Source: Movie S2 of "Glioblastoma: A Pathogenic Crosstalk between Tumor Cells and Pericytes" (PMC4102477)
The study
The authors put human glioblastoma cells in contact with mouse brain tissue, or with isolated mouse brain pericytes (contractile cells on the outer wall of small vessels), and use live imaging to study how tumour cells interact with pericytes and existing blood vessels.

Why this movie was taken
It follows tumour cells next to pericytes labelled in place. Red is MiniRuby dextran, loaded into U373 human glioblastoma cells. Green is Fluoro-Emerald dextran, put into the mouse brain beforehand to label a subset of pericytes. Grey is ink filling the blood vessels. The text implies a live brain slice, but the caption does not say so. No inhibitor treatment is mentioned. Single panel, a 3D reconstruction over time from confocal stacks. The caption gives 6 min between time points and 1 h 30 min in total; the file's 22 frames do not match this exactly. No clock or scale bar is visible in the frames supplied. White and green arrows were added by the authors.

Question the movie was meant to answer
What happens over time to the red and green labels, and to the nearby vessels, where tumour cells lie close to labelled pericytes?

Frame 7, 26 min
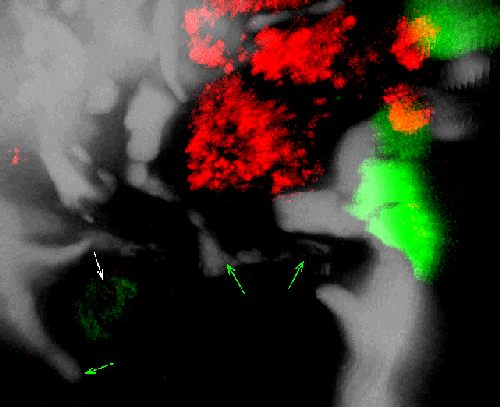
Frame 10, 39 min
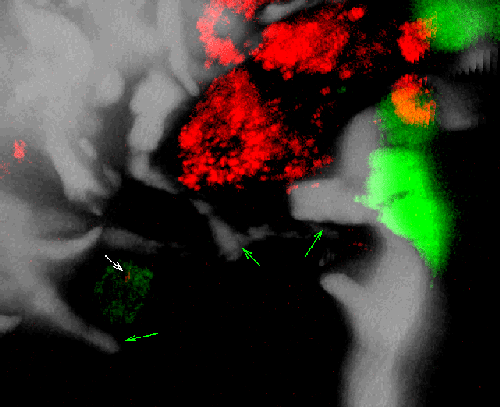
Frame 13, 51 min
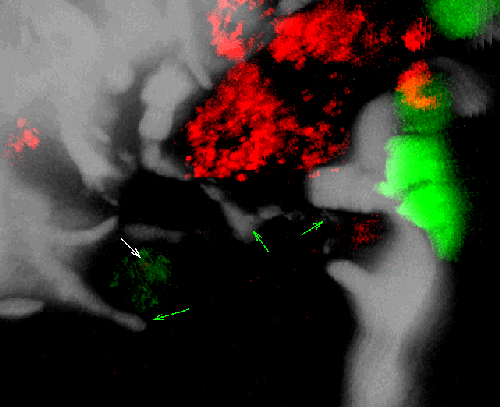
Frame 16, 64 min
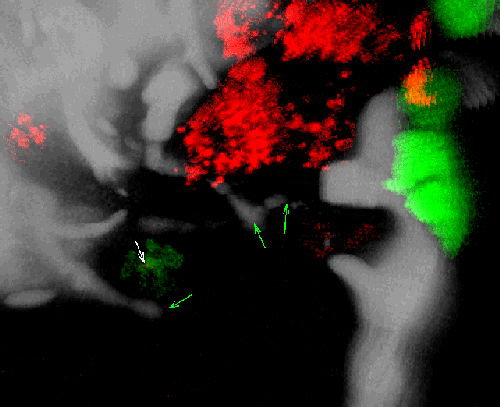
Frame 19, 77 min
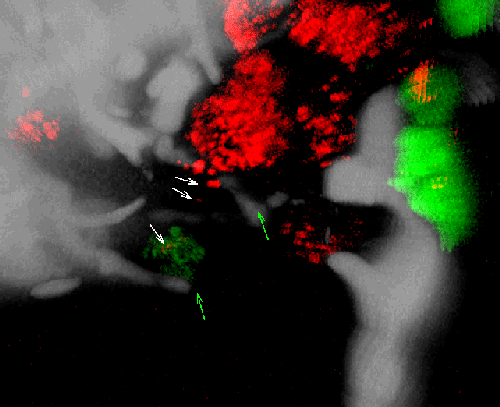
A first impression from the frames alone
MiniRuby appears in the isolated pericyte before any visible granule line leads to it, and stays punctate. Seen: MiniRuby specks stand out in this pericyte by about 26 min and form a spot at 34-43 min. The spot fades, returns at 56-60 min, and becomes a string across the cell by 90 min. The first granule off the tumour edge toward this cell appears only at about 60 min, and a gap remains at 90 min. Inference: the order is the reverse of delivery along the visible granule line. It fits an earlier unseen thin process, released vesicles, or engulfed tumour debris, with the granule line as a later or separate event. The discrete specks fit vesicular uptake better than shared cytoplasm, though dextran already held in vesicles could stay punctate after fusion. MiniRuby rises more than Fluoro-Emerald here, so better viewing of the cell alone does not easily explain the gain.

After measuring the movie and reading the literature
Tumour dye spots appear in an isolated pericyte
Spots of tumour dye really do appear in one isolated brain pericyte before a lasting trail of granules points to it, but a detached granule was already off the tumour edge minutes earlier, so the claimed reverse order of delivery does not hold as stated.

The claim is that tumour dye reaches a lone pericyte before any visible granule leads to it. This rests on one cell in one movie, and the tests that would settle it (raw sections, unclipped red, a membrane marker, a tumour-free slice) cannot be run here.

One finding goes against the claim. A detached red granule already lies off the pericyte-facing tumour edge in frames 2-4, roughly 4-13 minutes in, before the dye spot rises above noise. More granules leave the edge at frames 11-15. The first reader's 60 minutes matches the first arrowed granule, not the first granule. No granule was followed into the cell, so this does not prove ordinary delivery; it removes the clean reverse order. What survives is narrower: the spot precedes the lasting granule line of frames 18-22, which still stops short of the cell.

The spot itself is seen. Red pixels exceed the maximum of matched dark placements in 17 of 22 frames and rise to 149. The pattern persists and moves with the cell, fades and returns, and stays punctate. Bleed-through is unlikely, although the control pericyte itself carries red in some frames. Early on, at frame 7, only 39% of red pixels lie on visible green, so being inside the cell is not shown at the start.

What the timing means is untested. The pericyte slides about 113 pixels, fills from a hollow ring and gains 2.2-fold in green, while pericytes opposite lose half theirs. Local red and green rise together, with a flat ratio over frames 7-19. This suggests tissue moving through the imaged volume (inference). Against that, uniform brightening predicts far more early red than seen, and short-term red and green changes are unrelated. Pre-loading is possible because Methods describe 12 hours of incubation with tumour cells. The empty gap is weak evidence, since almost all background is clipped to zero. Punctate dye cannot separate fusion from vesicle uptake.

The source paper already arrows dye in this very cell, shows punctate transfer in Figure S2G and partly punctate dye in Figure S7F, and proposes uptake of released fragments. None of four other movies has a comparable cell.

I judge pre-existing dye coming into view about 50%, real arrival during the movie 35%, overlap 10%, bleed-through or autofluorescence 5%. Little is left as new.

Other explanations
(1) Real arrival during the movie, about 35%: by a dim process, shed granule or vesicle. This now includes the ordinary order, since a detached granule is seen at f2-4, before the spot exceeds noise. For: red outpaces green end to end; the spot moves from the tumour-facing rim to the centre; Fig S2G shows punctate transfer by 8 min elsewhere. Against: no granule was followed into the cell (0 events); the ratio is flat over f7-19; the same shift is expected as a hollow cell fills.
(2) Overlap in projection, about 10%. For: rendered volume only. Against: the spot travels with the cell; in the 8 frames sampled from f9, 92-99% of red pixels are also green, but only 39% at f7, so early specks were mostly not on visible green. That f7 value counts against 'inside the cell' at the start.
(3) Bleed-through or autofluorescence, about 5%. Against: pixels with G-B>=180 in the right pericyte have mean R-B 1.9, 0.9 and 0.6 at f1, f10 and f16, while the isolated cell reaches 22.6 at green 63. Counter-measurement: in other frames those bright pixels reach 5-13 (8.1 at f3, 9.5 at f5, 12.6 at f21), with real red signal overlapping there or a grid pattern in the red. Autofluorescence has no tumour-free control.
(4) Noise: rejected from f7.
Fusion against vesicle uptake is untested; dextran already in vesicles can stay punctate either way (established knowledge).

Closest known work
Nearest is the source, PMC4102477 (opened): same movie and cell, arrowed punctate MiniRuby transfer, proposed uptake of released fragments. Left as new: only that the spot precedes the lasting granule line, in 1 cell, with no secure meaning. PMC5322400 (opened in passages): nanotube transfer of alpha-synuclein, control proteins and membrane in cultured SH-SY5Y cells and human brain pericytes; no tumour or tissue. PMC5911609 (opened in passages): review on glioblastoma-activated pericytes that cites the source; nothing on delivery order in passages read. PMC8282675 (abstract opening only): nanotube mitochondrial transfer between glioblastoma cells and astrocytes. PMC4302643 (abstract opening only): cancer-cell microparticles act on mesenchymal stem cells in vitro.

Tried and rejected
'No granule before 60 min': rejected; granules seen at f2-4 and f11-15. My narrow-corridor test missed the f2-4 granule in its core but listed the f2 and f3 clusters, which I then wrongly dismissed. Noise: rejected from f7. Bleed-through: unlikely by the bright-pericyte control, which is contaminated by real red or a grid pattern in several frames. Uniform gain with clipping: rejected as sole cause. Focus flicker as cause of fading: unsupported; red changes did not follow green (0.24), tumour red (-0.04) or background (0.07). Hidden bridge in averages: none seen, but clipping makes this inconclusive. My first mask missed the upper half of the cell in f1-5; replaced by a hull outline.

